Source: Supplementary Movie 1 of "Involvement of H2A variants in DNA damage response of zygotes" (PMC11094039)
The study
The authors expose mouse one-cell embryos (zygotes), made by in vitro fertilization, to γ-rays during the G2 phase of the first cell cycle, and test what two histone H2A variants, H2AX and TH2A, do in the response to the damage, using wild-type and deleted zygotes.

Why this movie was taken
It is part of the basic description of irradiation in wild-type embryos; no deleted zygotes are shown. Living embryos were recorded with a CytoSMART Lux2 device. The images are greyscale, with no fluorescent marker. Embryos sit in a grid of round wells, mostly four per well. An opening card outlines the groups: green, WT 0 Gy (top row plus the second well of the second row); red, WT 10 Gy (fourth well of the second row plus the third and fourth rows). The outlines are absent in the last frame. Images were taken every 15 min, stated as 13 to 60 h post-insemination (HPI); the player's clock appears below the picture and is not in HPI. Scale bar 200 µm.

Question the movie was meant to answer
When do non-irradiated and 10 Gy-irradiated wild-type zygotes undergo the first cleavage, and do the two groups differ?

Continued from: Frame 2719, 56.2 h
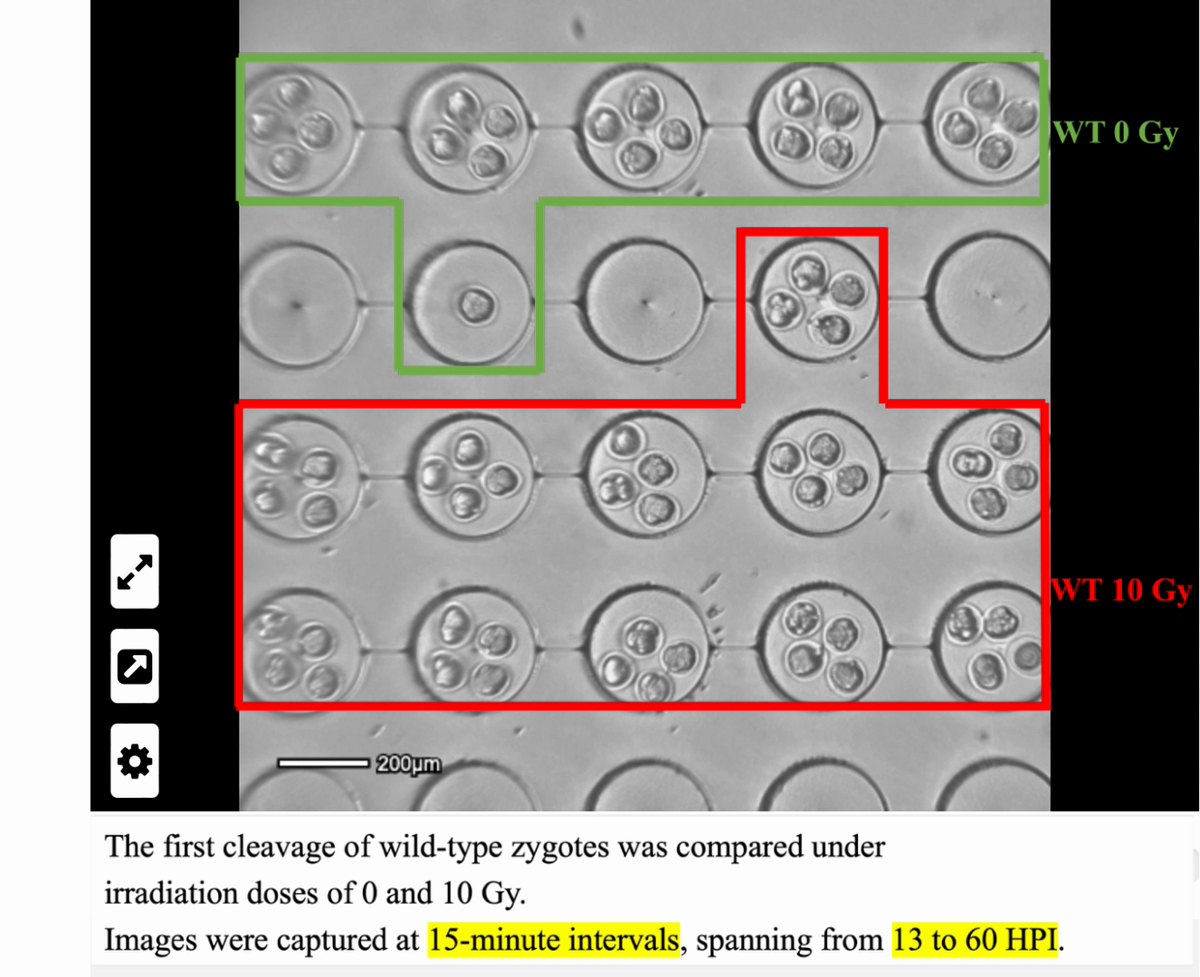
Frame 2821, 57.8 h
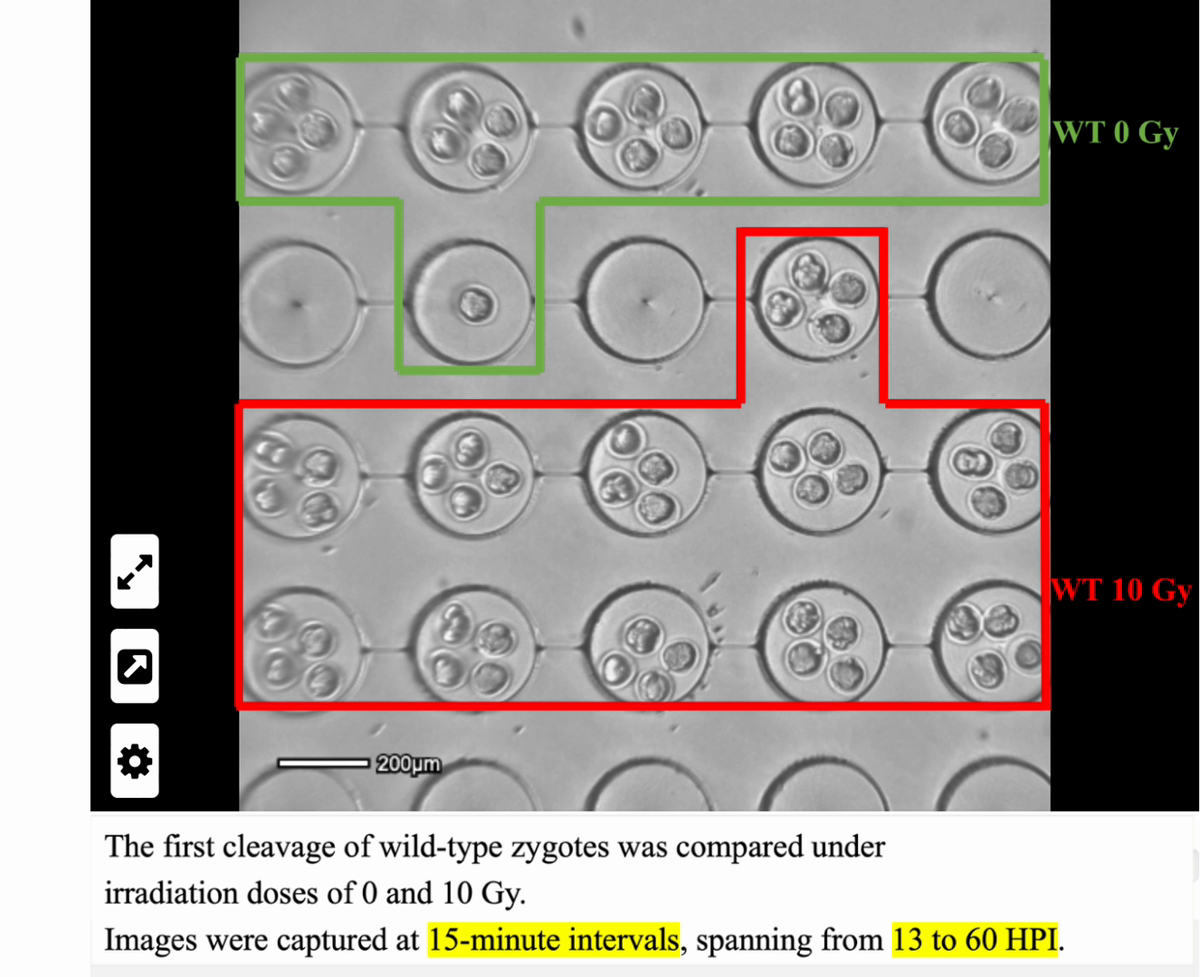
Most embryos hold their state over these roughly 90 minutes, with a few irradiated ones still apparently dividing singly. In the third row's second well, the embryo nearest the next well is compact and rounded until about 57.3 h, then looks distinctly lobed by 57.5 h and stays so. Such an abrupt, lasting change fits a delayed cleavage, since cytokinesis can finish within about one imaging interval, although a turn within the zona could also expose existing blastomeres. One embryo in the bottom row's fourth well also looks somewhat more lobed, less certainly.

The solitary control remains a single compact mass, further supporting sustained adhesion. The fourth-well control keeps its knobbly outline, so it has either not compacted or has done so only partly. The irradiated pair in the third row's last well stays two-celled, consistent with a long second interphase, though a new damage-induced arrest would look the same. No embryo visibly collapses, but intact outlines do not show that the dividing cells have repaired their chromosomes.

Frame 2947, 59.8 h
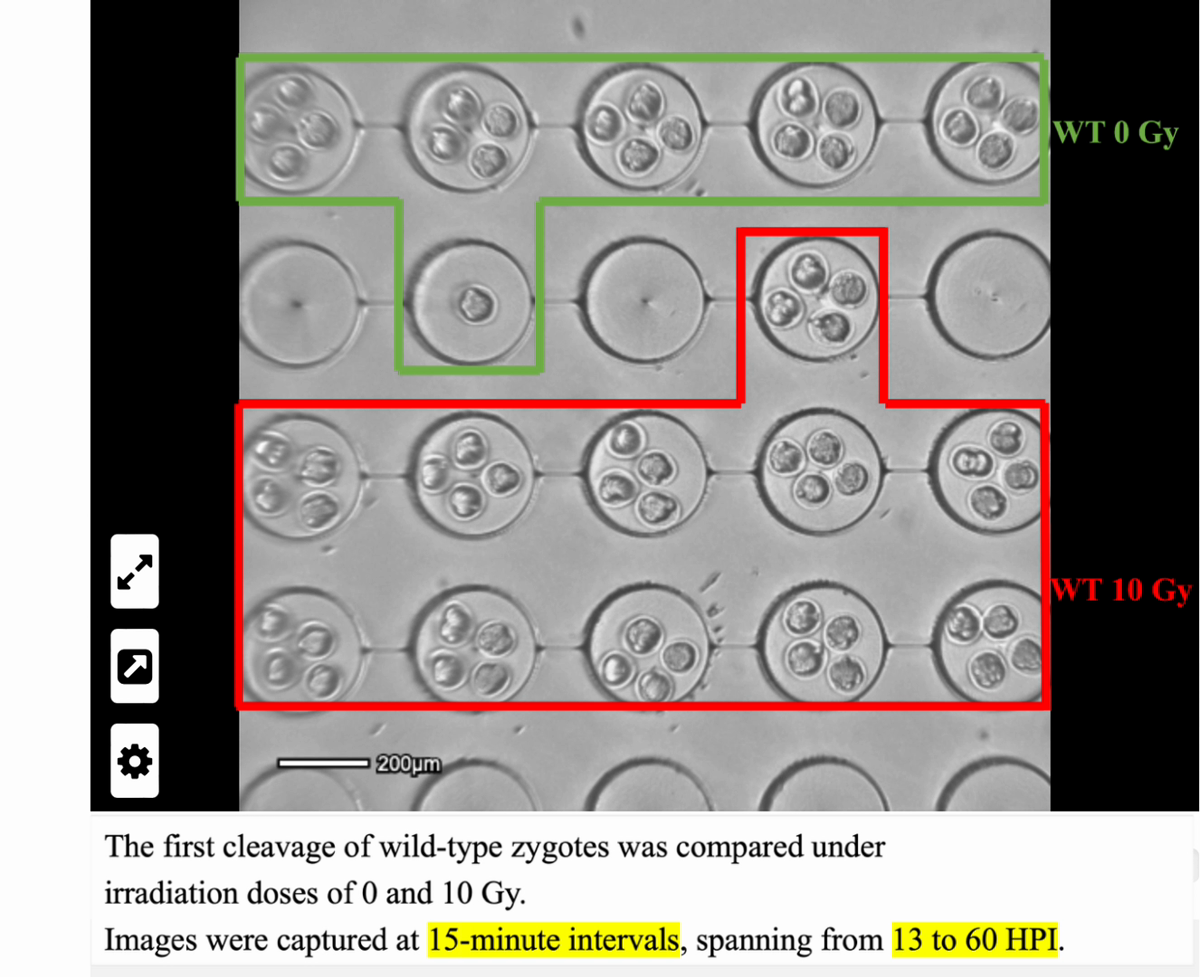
A burst of division runs through the irradiated embryos, mainly those released late. Between about 58 and 59 h, embryos in the third row's first and second wells and the bottom row's first and second wells break up from smooth masses into several small rounded lobes, about 9–10 h after their previous division, so this is probably third cleavage. One in the bottom row's last well goes from two lobes to many. Most smooth over again within one to two hours: in the third row's second well, the embryo nearest the next well is lobed to about 58.5 h and roughly triangular from 59 h. Blastomeres rounding for mitosis and then flattening together explain this, so adhesion works in these embryos too. The pair in the last well of that row is still two-celled.

The solitary control stays adherent, but from about 59.5 h its outline turns angular, perhaps as blastomeres round for a fourth cleavage. The fourth-well control keeps its lobed outline.

Overall, the controls cleaved early and nearly together, whereas after 10 Gy about 19 of 44 first cleaved at 17–22 h, about 17 at 31–39 h and a few later. That fits a reversible G2 checkpoint, although this movie cannot show whether the breaks were repaired.

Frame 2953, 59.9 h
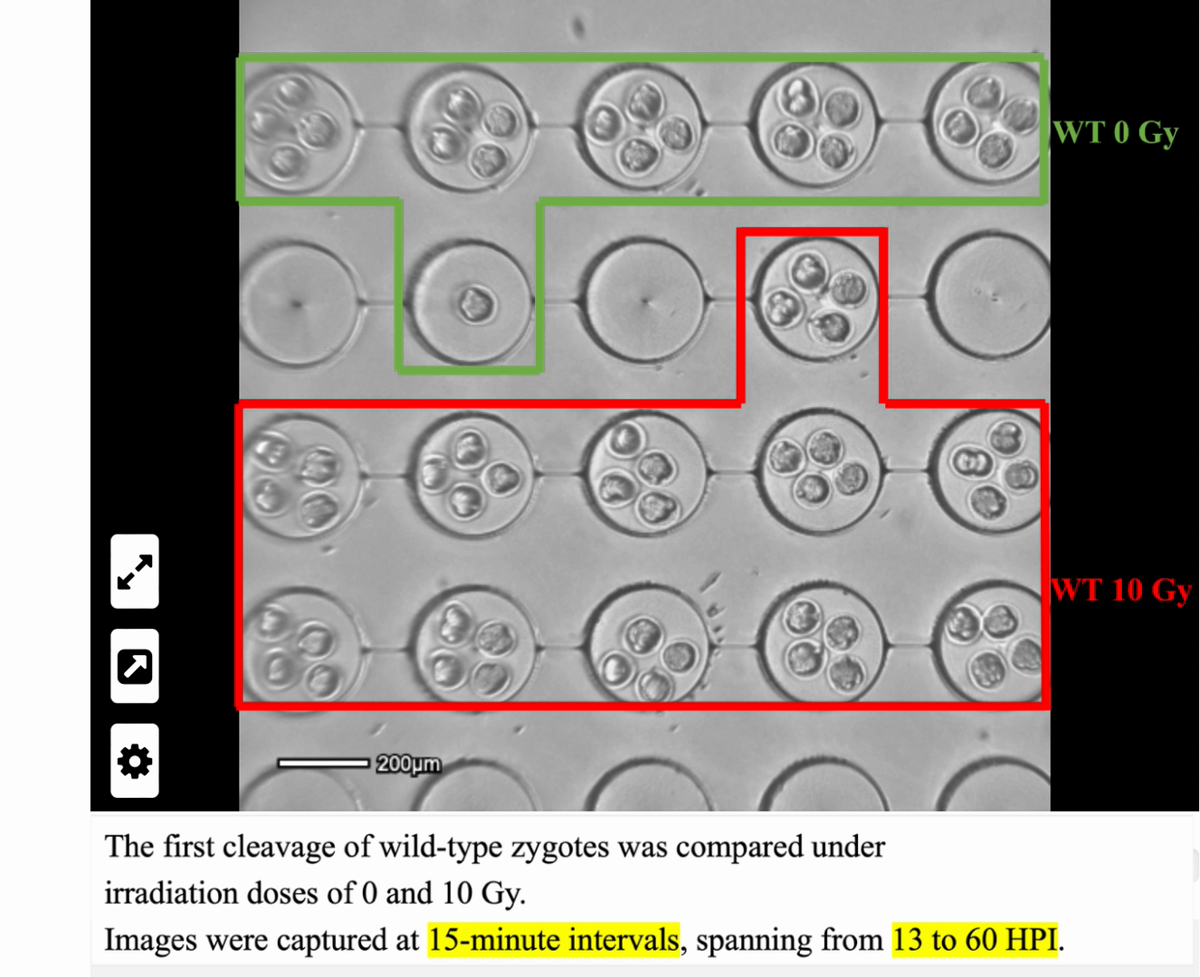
No embryo in either group changes its cleavage state or adhesion here. The step is shorter than one acquisition interval, so the stillness does not show that any cell cycle has stopped. The third-row embryo that divided and then smoothed keeps its roughly triangular outline. The irradiated pair in that row's last well is still two-celled about 10 h after cleaving, well within even the shorter second cycles seen here, so it need not be newly arrested.

The solitary control still holds together as one mass, but its outline is angular rather than evenly rounded. Its blastomeres adhere closely, yet either compaction is only partial or cells are rounding up for the next division, since in fully compacted mouse embryos generally, cortical tension smooths the surface. Blastomere number, chromosome damage and checkpoint activity cannot be read from these outlines, so the firm result remains the delayed, staggered first cleavage after 10 Gy.

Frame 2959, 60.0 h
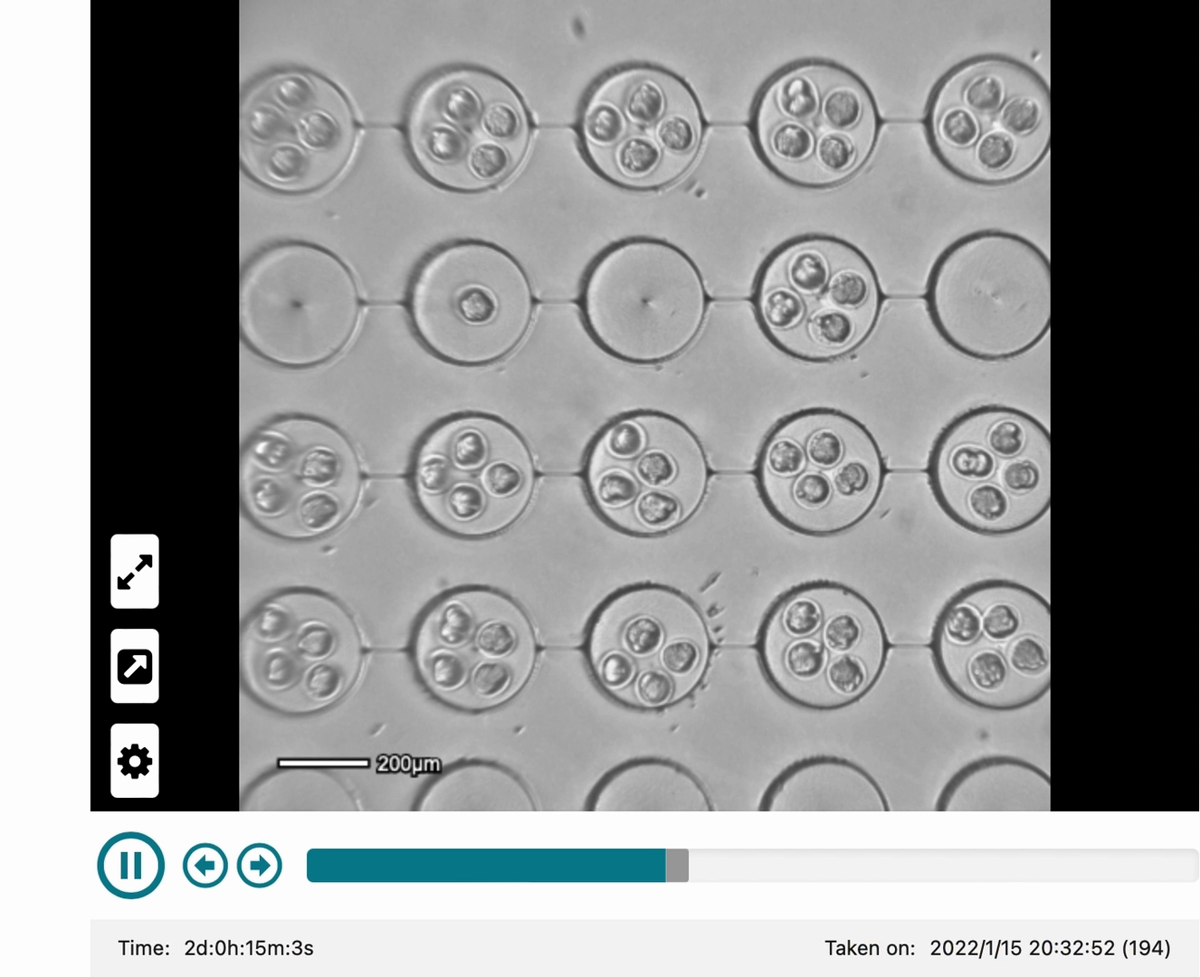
The embryos reach the end of the recording still out of step, with no clear new cleavage over at most about one acquisition interval. Irradiated embryos in the bottom row's third and fourth wells keep their lobes, the pair in the third row's last well stays two-celled, and the solitary control remains adherent but angular. One irradiated embryo in the third row's fourth well looks more notched, perhaps because blastomeres are rounding up or turning; a single step cannot show which. Three irradiated zygotes, in the second-row well, the third row's fourth well and the bottom row's third well, have shown no cleavage at all; lasting arrest, failed fertilization or poor health could each explain this.

The final clock reads 48 h 15 min, slightly more than the stated 47-hour span, so absolute HPI values may be about an hour too low at the end. The error is only minutes at the controls' first cleavage near 14–15 h, which is therefore genuinely early. The contrast within the movie does not depend on it: controls cleaved first and nearly together, irradiated zygotes later and in two spread-out batches. That fits a G2 checkpoint released over time, though delay within mitosis, the fidelity of repair and later developmental potential remain untested here.

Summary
Mouse zygotes run their first cell cycles largely on maternal products, with CDK1 driving entry into mitosis. Here all 21 control zygotes cleaved nearly together at about 14–15.5 h. They stayed two-celled through a long interphase, divided again at about 31–35 h, and most divided a third time at about 41–47 h. Many then looked smoother, probably through cell–cell adhesion, and some became knobbly again near 53 h, probably at a fourth cleavage. The solitary control ran later, smoothing at about 52 h.

After 10 Gy, nearly all zygotes were still single at 17.0 h, with intact outlines. About 19 of 44 first cleaved at 17–22 h, none between about 22 and 31 h, about 17 at 31–39 h and about four later, the last near 50 h. Three never cleaved and one could not be judged. Most that divided went on to further cleavages.

A G2 checkpoint that restrains CDK1 around DNA breaks, and is eventually released, best explains this. Whether such a checkpoint works fully in zygotes is disputed, but 10 Gy of γ-rays in G2 has been reported to cause G2 arrest (cited in PMC7505953). Delay within mitosis could look the same, and neither repair nor checkpoint activity was visible.

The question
The groups differ: controls first cleaved at about 14–15.5 h and nearly together, whereas irradiated zygotes did so from about 17 h to 50 h, mostly in two batches. The 13.0 h frame shows single cells in both groups. By 22.6 h all controls are paired, while more than half of the irradiated cells remain single. By 44.6 h nearly all irradiated embryos have two or more lobes.

The movie answers clearly that 10 Gy delays first cleavage, by about 2.5–7.5 h in the first batch and 17–24 h in the second, and that most zygotes recover. Embryos seen end-on, out of focus or cut by the edge make the counts approximate, and possible unfertilized eggs limit what the uncleaved cells mean. The 48 h 15 min clock exceeds the stated 47 h span, so HPI values may be about an hour low at the end but only minutes off at first cleavage.

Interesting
Release came in two batches separated by about nine hours without any, and the second began as the controls entered second mitosis. Held zygotes may miss one window and wait for a maternal timer to raise CDK1 activity again; two classes of damage, repaired quickly and slowly, could also give two batches. Moderate confidence in the pattern, low in the cause. Live CDK1 and chromatin reporters, with CHK1 or WEE1 inhibition during the pause, would separate these. γH2AX alone might mislead, because one study did not detect it in one-cell embryos after γ-rays (cited in PMC7505953).

The second cycle lasted about 19 h in early-released embryos, like the controls' 18.5 h, but only about 14 h in late-released ones. Preparation for zygotic genome activation may have continued during the arrest and shortened the next interphase; weaker checkpoint control in the two-cell embryo is another explanation. Moderate confidence, from 14 early and 15 late embryos. PCNA and H2B imaging with a nascent RNA label would show which phase shortens and reveal lagging chromosomes or micronuclei.

Some late-released embryos smoothed between divisions by 57–60 h despite being a division or more behind. In other work, compaction occurred on time even when mouse embryos stopped dividing at the four-cell stage (PMC5748970), so adhesion may follow time since fertilization rather than cell number. Low confidence, because outlines do not measure adhesion. E-cadherin and membrane imaging, comparing embryos at equal age and at equal cell number, would test this.

